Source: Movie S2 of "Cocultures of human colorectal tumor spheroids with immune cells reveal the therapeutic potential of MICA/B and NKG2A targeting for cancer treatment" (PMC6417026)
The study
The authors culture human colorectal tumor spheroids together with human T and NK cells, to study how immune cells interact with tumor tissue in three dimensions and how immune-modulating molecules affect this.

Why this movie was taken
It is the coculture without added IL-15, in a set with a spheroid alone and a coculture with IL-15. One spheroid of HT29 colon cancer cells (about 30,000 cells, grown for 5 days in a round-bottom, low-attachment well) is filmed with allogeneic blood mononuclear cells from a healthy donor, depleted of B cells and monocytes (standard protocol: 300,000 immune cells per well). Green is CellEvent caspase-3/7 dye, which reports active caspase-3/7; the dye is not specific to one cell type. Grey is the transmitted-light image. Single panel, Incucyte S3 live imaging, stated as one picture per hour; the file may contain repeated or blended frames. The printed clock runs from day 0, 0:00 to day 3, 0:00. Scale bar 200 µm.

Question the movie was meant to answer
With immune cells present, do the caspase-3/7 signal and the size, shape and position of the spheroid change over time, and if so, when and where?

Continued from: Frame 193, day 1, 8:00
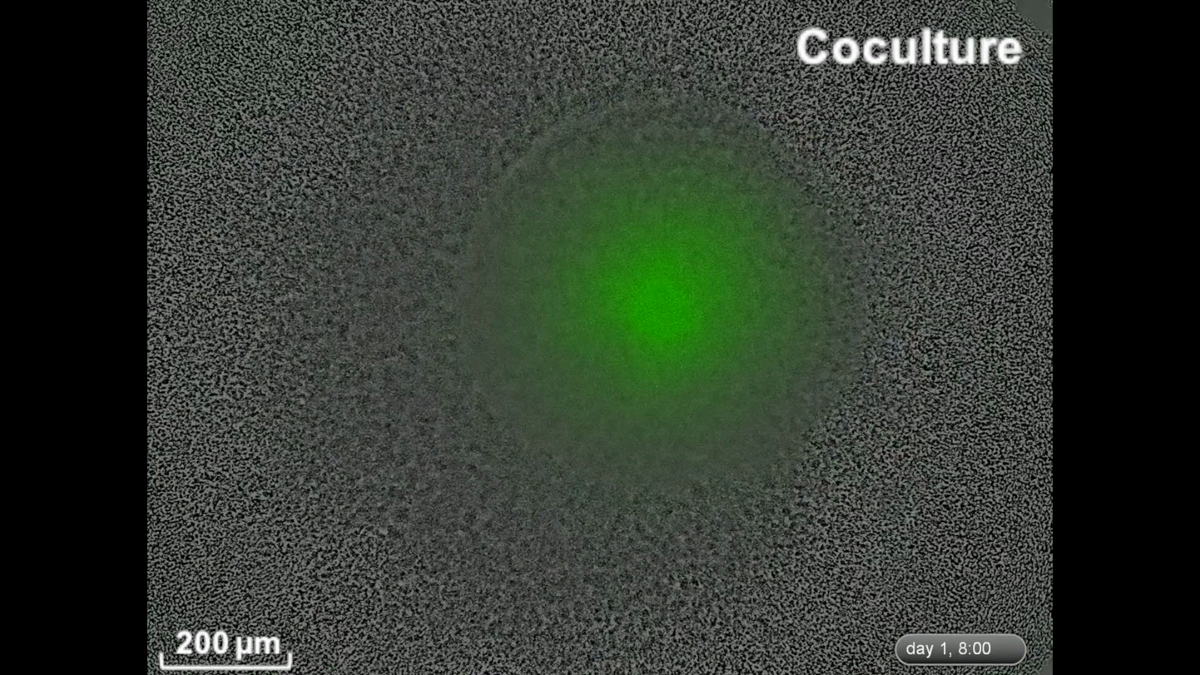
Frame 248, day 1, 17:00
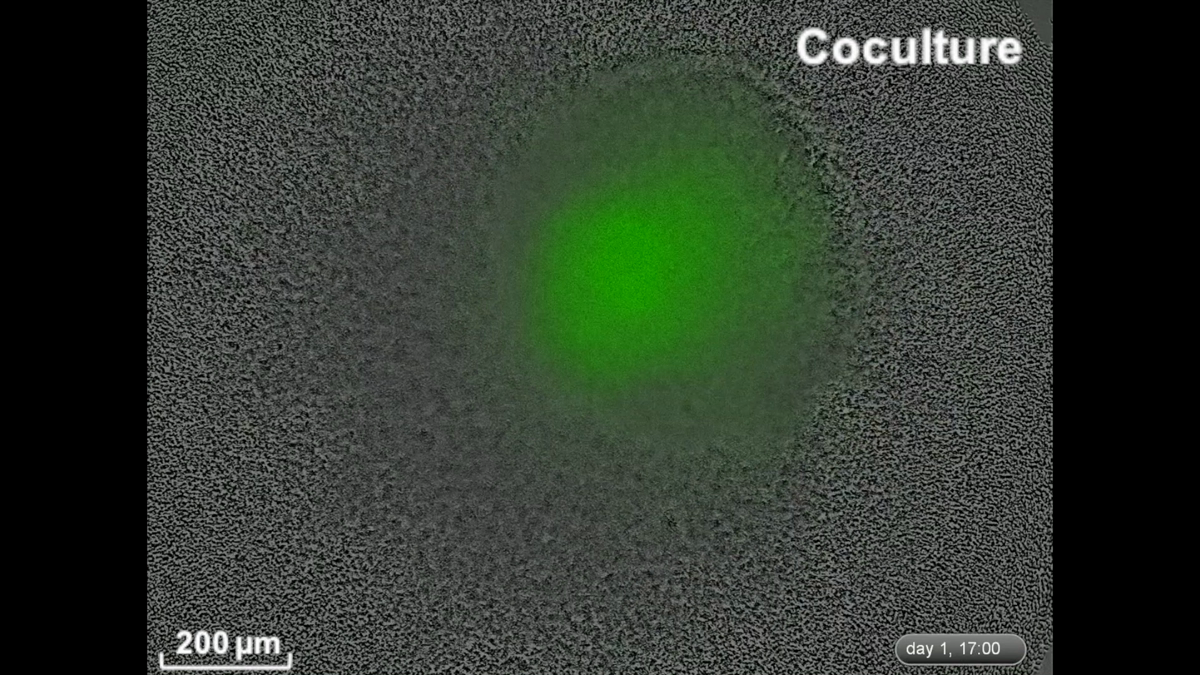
The tumour's dying zone now looks larger and clearly lopsided, the first change that may reflect new cell death. The strong caspase-3/7 signal grows from a compact core about 150 µm across to an oblong patch of roughly 250-300 µm. Most of that change comes by about 12:00-14:00, and the patch then stays broad. It lies off-centre, with a fairly sharp edge near one flank, while the opposite half carries only a faint haze.

Rotation, my earlier explanation, can account for the lopsidedness but less easily for the enlargement, unless it brought a buried dying zone closer to the lens, where thick tissue scatters less light. Otherwise more tumour cells have probably activated caspases, through core starvation spreading outward or lymphocytes attacking one side.

The spheroid drifts about 50 µm and may be slightly narrower, but stays cohesive. Coarser grains line the border away from the patch, possibly small lymphocyte clumps; with no match between them and the signal, immune killing remains unproven.

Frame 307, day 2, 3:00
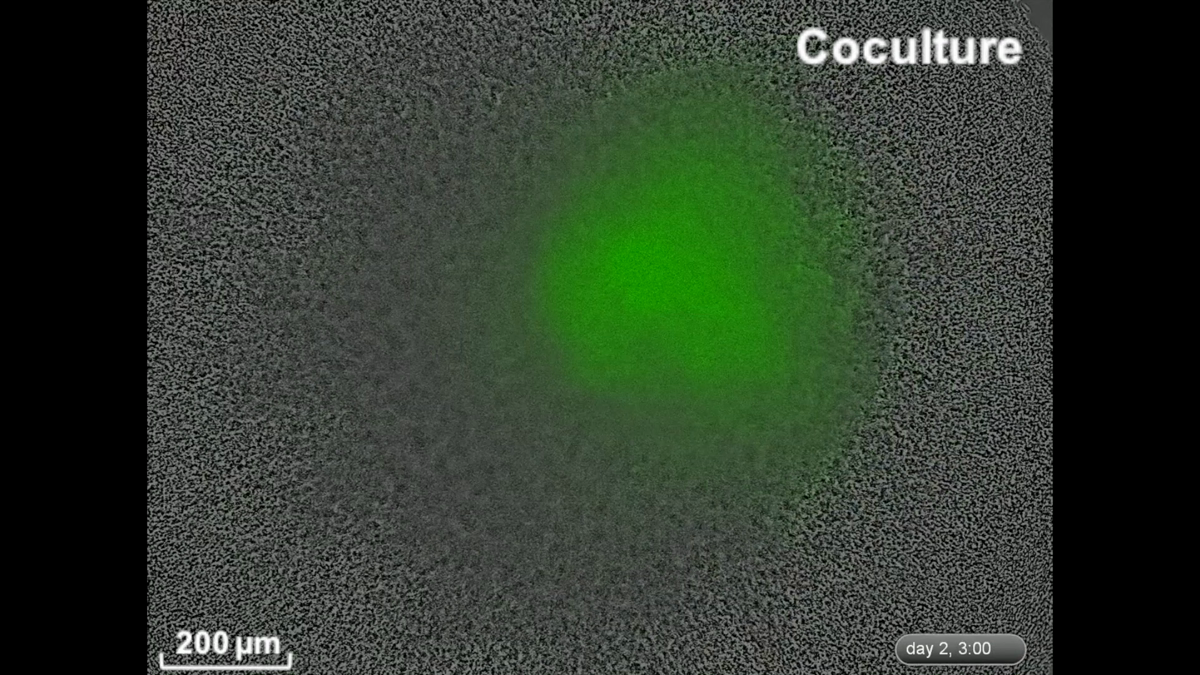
Caspase activity now spreads through much more of the tumour, so new cell death is a likelier explanation than before. The strongest caspase-3/7 patch lengthens from about 270 to 320 µm, and the area of fainter signal around it grows by nearly half. Its sharp flank stays nearly in place while signal builds gradually into the formerly faint half, and by about 23:00 to 1:00 a second lobe stands out beside the original core. Simple rotation would tend to move a patch rather than keep one side and add the other, although turning could still expose another buried lobe.

The haze also reaches closer to the margin, where the border is more ragged and a few grains look faintly caspase-positive. These could be dying tumour cells or lymphocytes; the dye cannot distinguish them. Worsening starvation alone now fits less well, because the spheroid filmed without immune cells keeps a round, central signal that does not spread in these hours. Lymphocytes have therefore probably begun to add to the death, directly or through secreted factors, although no attack is resolved. The spheroid drifts little and remains one body, so death has not yet become visible fragmentation.

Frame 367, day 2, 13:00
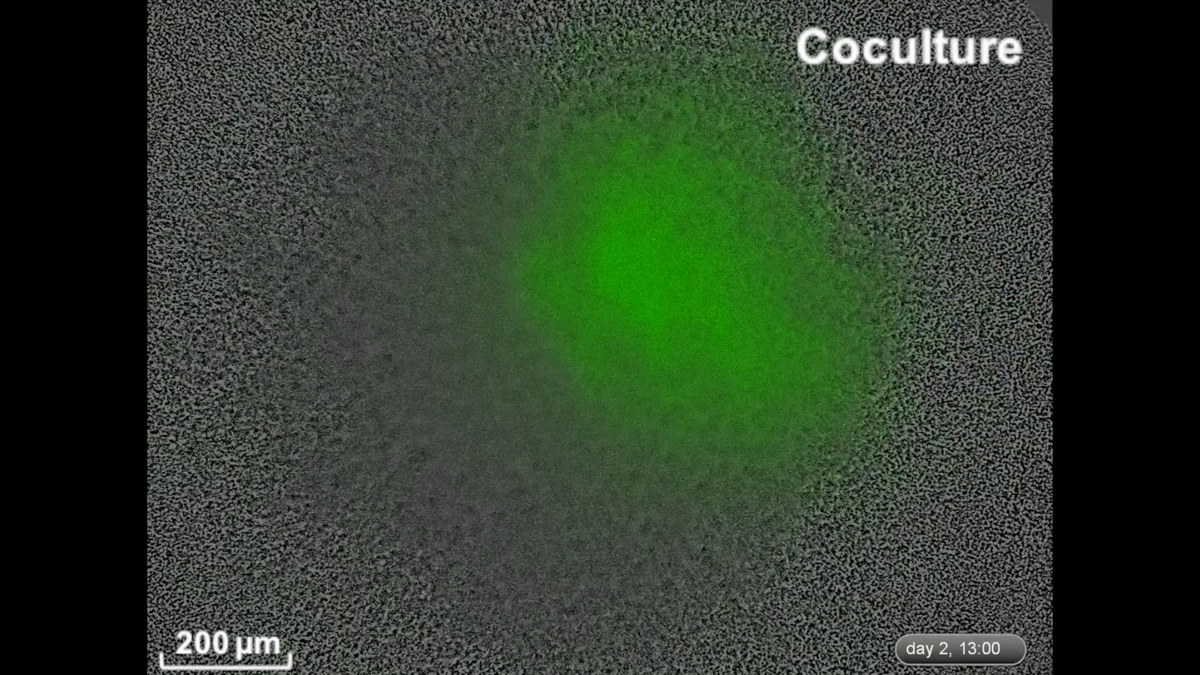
The tumour's caspase-active region keeps widening, which favours continuing cell death, although the spheroid has probably also turned. The moderate-to-strong signal grows from roughly 410 to about 510 µm along its longest axis. The second lobe stretches toward the outer margin mainly between about 4:00 and 8:00, then blends into a broad slope around the main peak; that peak has been at the top of the display range throughout, so any further rise in it cannot show. One part of the formerly sharp flank loses signal while the opposite end gains it, so that flank was less fixed than I suggested; a slow turn would do this, but would less readily explain the overall widening.

Faint signal now reaches the ragged border more widely, and more grains there look weakly positive. Dying outer tumour cells, dying lymphocytes or scattered light could produce this. Lymphocyte killing is plausible alongside starvation, but no attack is resolved. On the far side the tumour's edge merges with the smooth, caspase-poor zone of carpet that has lain over the well bottom from the start and that the spheroid has partly left, so shrinkage cannot be judged; no large fragments separate.

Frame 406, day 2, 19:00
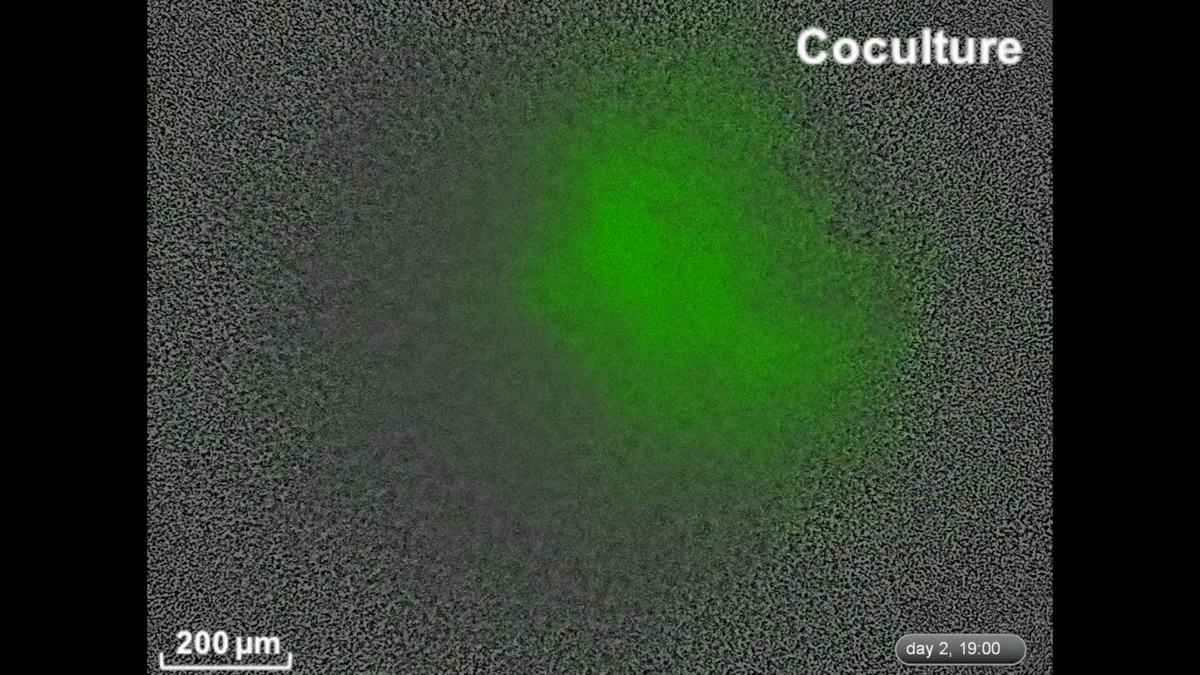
The tumour's caspase-active region keeps growing, but more slowly, while it changes shape. Its moderate-to-strong signal lengthens a little, from about 510 to 530 µm, and the whole signal area gains only about 7% in six hours, roughly half the previous pace, so further death is likely but modest. The signal draws gradually into a bent ridge joining the original core to the second lobe. Between these lobes the outer flank dims and the grainy border bends inward, forming a shallow notch. Dying cells there may have lost dye or loosened from the surface, leaving room for lymphocytes. Slow rotation of a lopsided spheroid could produce the same shape.

Grains outside the second lobe look weakly positive, but they could be tumour cells or lymphocytes, and no attack is resolved at the notch. The smooth, caspase-poor zone on the other side is not tumour that has spread out: it belongs to a round area of carpet, now about 940 µm wide, that has stayed centred on the well while the tumour moved off it. Lymphocytes piling up at the well bottom, or softer focus there, would explain why it is slowly becoming smoother and wider. It blends with the tumour's edge, so the remaining tumour mass cannot be measured, and no large fragment separates.

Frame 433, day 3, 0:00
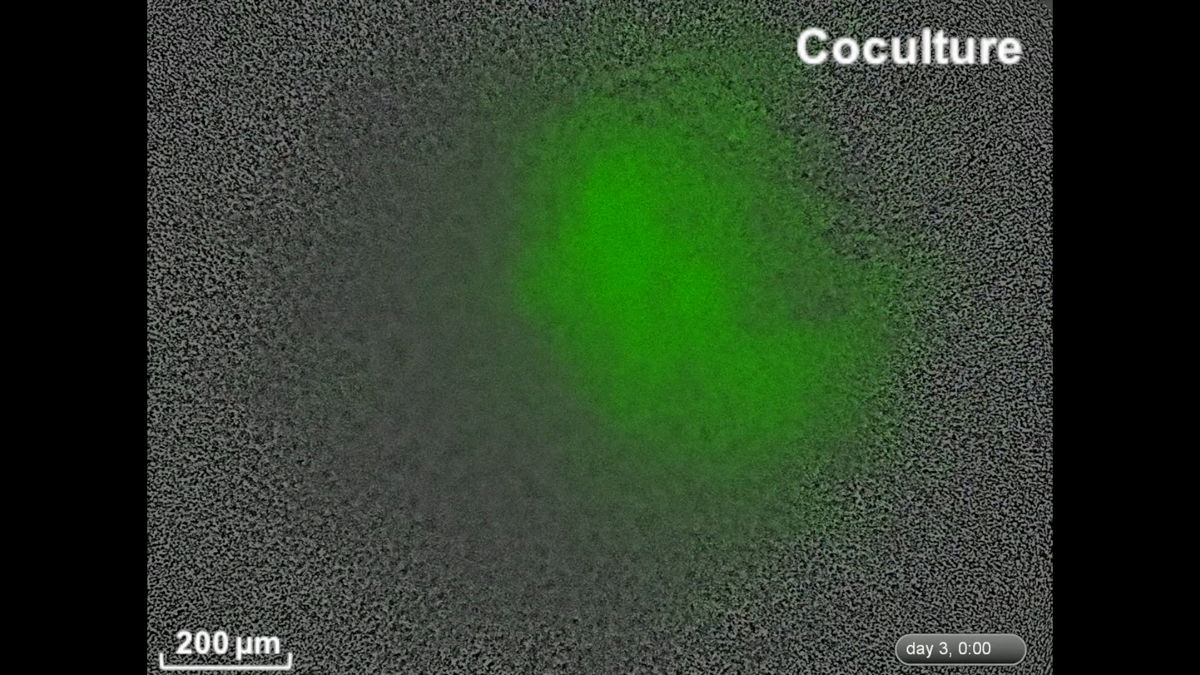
The tumour ends three days with immune cells carrying a large caspase-active region that is still slowly gaining. The strongest signal covers about 13% more area than five hours earlier as the bright core broadens, while the outer limit of the signal grows only a few percent. The second lobe shifts gradually inward by roughly 50 µm and the ridge joining it to the core steepens, which continued slow turning would explain. Some more interior caspase activation is therefore likely, but no fresh wave of death. The flank between the lobes stays dim and its notch persists, so a lasting surface defect is possible, but rotation has not been excluded.

Weakly positive grains remain along the ragged margin, and no attack or large detached fragment is resolved. Over the whole movie, caspase activity first narrowed toward the core, then spread from about the middle of day 1 until its faint outer limit enclosed about as much area as the whole spheroid did on day 1, although scattered light enlarges it. The spheroid filmed without immune cells stayed round and sharp-edged, with signal confined to its middle. Starvation alone therefore does not easily explain the spread, and lymphocytes probably contributed even without added IL-15. The blurred far side still prevents judging shrinkage.

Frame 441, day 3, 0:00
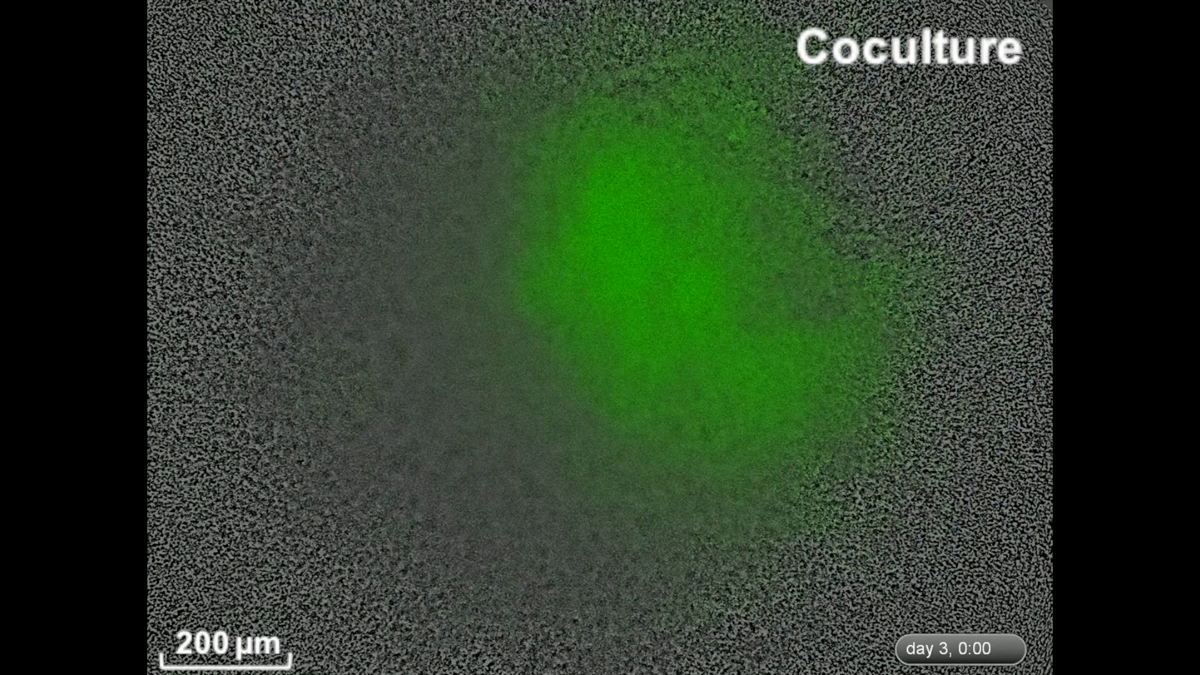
The tumour and lymphocytes show no new change, and the clock still reads day 3, 0:00, so this is almost certainly the final hourly picture held on screen. The caspase-3/7-active core, its joined second lobe, the dim notch between them and the weakly positive grains along the ragged margin all stay in place. Even the lymphocyte carpet keeps its grain, which living, crawling cells would not do over an hour. The stillness therefore does not mean that cell death has stopped or that the tumour has stopped turning.

The endpoint stands as before: a large, lopsided region of caspase activity has developed in the tumour without visible break-up into large fragments. Starvation probably accounts for the original core, and lymphocytes without added IL-15 probably contributed to the later spread, but no killing event is seen.

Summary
HT29 cells formed a cohesive, unanchored spheroid whose inner cells were probably already dying from poor supply when donor lymphocytes were added. T and NK cells can activate tumour caspases through granzymes or death receptors, but without added IL-15 such killing is expected to be weak; in another study, colorectal spheroids kept their border with untreated NK cells and lost it with NK cells given an IL-15 agonist (PMC10954783). At day 0, 0:00 the spheroid was round, about 570 µm across, with caspase-3/7 signal throughout its interior and a dim rim. By 21:00 the strong signal had narrowed toward a central peak, and the border had blurred. From day 1, 0:00 to about 12:00 the tumour moved and probably turned as one body, leaving the middle of the well. From about 11:00-12:00 on day 1 the caspase-active region became broad and lopsided, gained a second lobe by about day 2, 1:00, and its moderate-to-strong part reached about 510 µm by 13:00. It then grew more slowly to the end while changing shape. The spheroid-alone movie shows central signal without this spread, so lymphocytes probably contributed; no individual attack or large detached fragment was resolved.

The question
Yes for signal, position and shape; only partly for size. Caspase-3/7 signal contracts during day 0 and until about 8:00 on day 1, then spreads, mostly on one side and toward the ragged margin. Its moderate-to-strong area roughly triples from that minimum and ends about 80% above the start; the peak is at the display limit, so extent is the safer measure. Position changes most from day 1, 0:00 to 12:00, often 20-80 µm per hour. The outline goes from round to blurred and irregular, with a notch by day 2, 19:00. Diameter rises slightly to about 600 µm on day 0 and cannot be judged later. Compared with one well each: the spheroid alone stays round, sharp-edged and nearly still, with its signal no wider at day 3 than at 6:00 on day 0 beyond a few percent; with IL-15, signal already fills the spheroid and reaches surrounding cells by day 1, 0:00, and the outline is later lost. The effect here is therefore later and smaller than with IL-15, but more than in the tumour alone.

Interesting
Early caspase signal contracts before it spreads. The spheroid alone shows no such narrowing during day 0 although its background glow also falls, so fading background is not the whole explanation. Dying middle-zone cells may lose cleaved dye, or lymphocytes covering the tumour may blur or hide signal. Confidence is high that the signal narrows, low on the cause. A membrane-integrity dye and sections stained for cleaved caspase-3 at 0 and 21 hours would test this.

The tumour travels for hours on day 1, away from the lowest part of the well, whereas the spheroid alone mostly shifts under 10 µm per hour and never more than about 20. Crawling lymphocytes, whose carpet is rearranged every hour, probably push it. Confidence is high for movement, moderate for turning and for this cause. Bead-marked spheroids with living, fixed or motility-blocked lymphocytes would separate pushing from flow.

The late spread is one-sided, although lymphocytes surround the tumour. It builds after the spheroid has moved off the well bottom, beside a smooth round zone of carpet that was about 720 µm wide at the start and about 940 µm at the end. That zone is probably out-of-focus or piled-up lymphocytes, not tumour. Perhaps lymphocyte contact or supply differs between the two sides, or rotation displays one dying flank. Confidence is high that the zone is fixed to the well, low on why death is one-sided. Separately labelled tumour and immune cells in optical sections would show which cells are caspase-positive and where lymphocytes enter.

